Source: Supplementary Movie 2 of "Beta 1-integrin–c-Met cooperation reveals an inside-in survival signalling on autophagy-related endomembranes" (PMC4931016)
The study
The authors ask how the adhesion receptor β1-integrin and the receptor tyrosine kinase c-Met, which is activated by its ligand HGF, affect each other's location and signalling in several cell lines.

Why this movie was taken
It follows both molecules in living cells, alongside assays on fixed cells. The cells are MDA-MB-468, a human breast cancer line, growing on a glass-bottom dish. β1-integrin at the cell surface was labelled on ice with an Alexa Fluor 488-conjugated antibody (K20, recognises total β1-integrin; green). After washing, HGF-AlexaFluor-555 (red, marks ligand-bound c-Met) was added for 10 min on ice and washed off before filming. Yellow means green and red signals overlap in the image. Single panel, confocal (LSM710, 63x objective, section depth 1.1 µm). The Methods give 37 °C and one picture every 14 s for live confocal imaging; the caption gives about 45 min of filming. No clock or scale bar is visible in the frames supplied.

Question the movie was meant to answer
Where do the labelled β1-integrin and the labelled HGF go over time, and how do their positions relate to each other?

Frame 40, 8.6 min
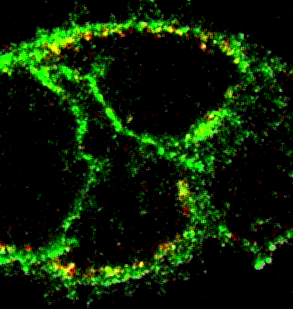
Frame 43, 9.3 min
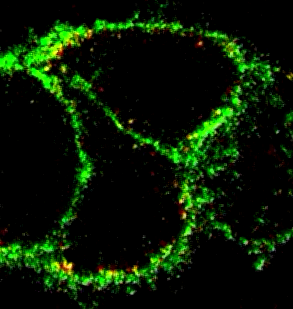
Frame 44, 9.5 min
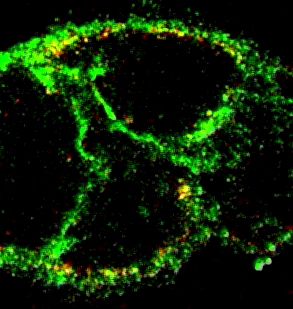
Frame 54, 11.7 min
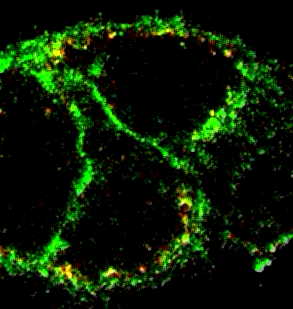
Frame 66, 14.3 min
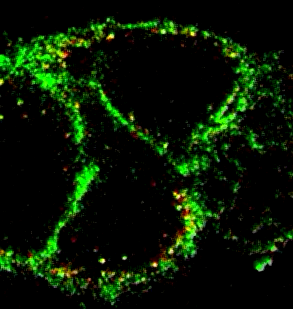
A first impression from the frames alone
Endosome-like spots keep returning to one small site in the left-hand cell for over 30 min. Seen: an HGF-rich spot lies off the contact at about 8.8, 11.7 and 12.8 min. Spots with both labels or unequal labels then occupy nearly the same small area at 14.1, 17.9, 20.5, 21.8, 30.7-37.3 and 40.8-45.0 min. Debris beside the right-hand cell stays almost still after about 6 min, so the field drifts little. The inward-moving body of 30-34 min ends here, where an HGF-rich spot was already present at 30.7-32.0 min. The notes treat these spots one by one. Inference: this could be a standing docking or sorting site, such as a microtubule convergence point or a pocket beside the nucleus, that c-Met reaches before much integrin does. A plain alternative is that the section contains little cytoplasm there, so any vesicle has to appear in that pocket.

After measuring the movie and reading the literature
Cargo vesicles gather beside one cell's probable nucleus
In one of four cells in the film, swallowed growth factor and adhesion receptor gathered in the same small pocket, probably next to the nucleus, during two periods separated by a nearly empty gap of about five minutes, and a few vesicles that simply stay put could explain most of it.

The tests that would show a standing docking site either came out against it or cannot be run. Only one of four cells has its busiest place at the same position in both periods; in the other three it moves by 65-80 pixels. Within each period, the occupancy is no more than a few resident bodies placed at random would give once their tracks are kept whole (p 0.22 and 0.72). Nuclear, tubulin, centrosome and Rab markers and 3D stacks do not exist for this movie, and frames were not registered to the cell.

What is seen is a pocket in the left cell between the integrin-rich corner and a dark oval that is probably the nucleus. Labelled spots occupy it in up to 73% of frames between 54 and 83 and 42% between 84 and 114. It is nearly empty from 115 to 138 although spots remain visible elsewhere, then occupied in 91-100% of frames from 139. In this second period an incoming body with both labels meets an HGF-rich spot, at frames 149-153, and bodies stay at almost the same position. It is one event, and a single section cannot show fusion.

Some evidence remains for the place itself. Both periods pooled exceed the null (p at most 0.03), and spot density is 2.3-4 times that of the surrounding cap. Yet peaks this close have an 8.5% chance within the cap, the number of time bins visited is ordinary, other places in the field are as persistent or more so before frame 139, and the site was picked after seeing the data. HGF coming before integrin rests on eight early detections, some beside bright integrin membrane, and the difference is small or absent later.

The simplest reading is inward movement and retention of a few endosomes in a narrow space beside the probable nucleus. Movie 1 shows HGF spots held in compact clusters, though without a matched test. The source shows such cargo around nuclei in adherent MDA-MB-468 cells at 120 min and beside the nucleus in suspended A549 cells. Its passages read do not describe a site over time. Other work that I opened reports EGF receptor endosomes moving to the perinuclear region and HGF promoting capture of endosomes at the nuclear surface.

What is left as new is a two-period time course in one cell. I therefore lower the chance of a real standing site and score the interest low.

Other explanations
1. Standing docking or sorting site (about 8%): for, two periods within 8 px and pooled p at most 0.03; against, 1 of 4 cells, each period within the resident-preserving null, bins visited ordinary, 0.085 in the cap. No tubulin, centrosome or Rab marker.
2. Pure section geometry without retention (about 11%): for, narrow cap, single 1.1 um section; against, 2.3-4.0x density over the rest of the cap and long-lived bodies. It overlaps with the best explanation.
3. Drift, duplicates or noise (about 1%): against, checks. Local refocus could cause the gap and is not excluded.

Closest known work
Nearest opened: PMC4931016 (source), same cell line and cargo, perinuclear stills and co-trafficking; left as new is only a time course in 1 cell with two periods in one pocket.
PMC7889693 (opened, passages): EGF receptor endosomes move by dynein to the perinuclear region; same direction, different receptor, volumetric imaging.
PMC8613289 (opened, passages): HGF increases endosomes close to the nuclear surface, captured through EphA2; same ligand, different cell line and cargo; nuclear attachment was not tested here.
PMC11196213 (opened, passages): MET trafficking; cites perinuclear MET trafficking for STAT3.
PMC2528569 and PMC522795: tried, unavailable, unread. PMC6697747: abstract only, Met/beta1-integrin co-accumulation on endosomes.

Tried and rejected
Loose red-spot detector marked membrane texture. Whole-field correlation after frame 10 follows cell shape. Combined-channel red/green ratio was biased by green texture, replaced in a check. My first claim that track randomisation proves long occupancy is withdrawn for each period taken alone: broken tracks made that null too low. The null lets shifted tracks cross masks, so p values are approximate; cell outlines in a check were drawn by hand. No registration to the cell was made, and a cell-fixed rather than camera-fixed site is untested.

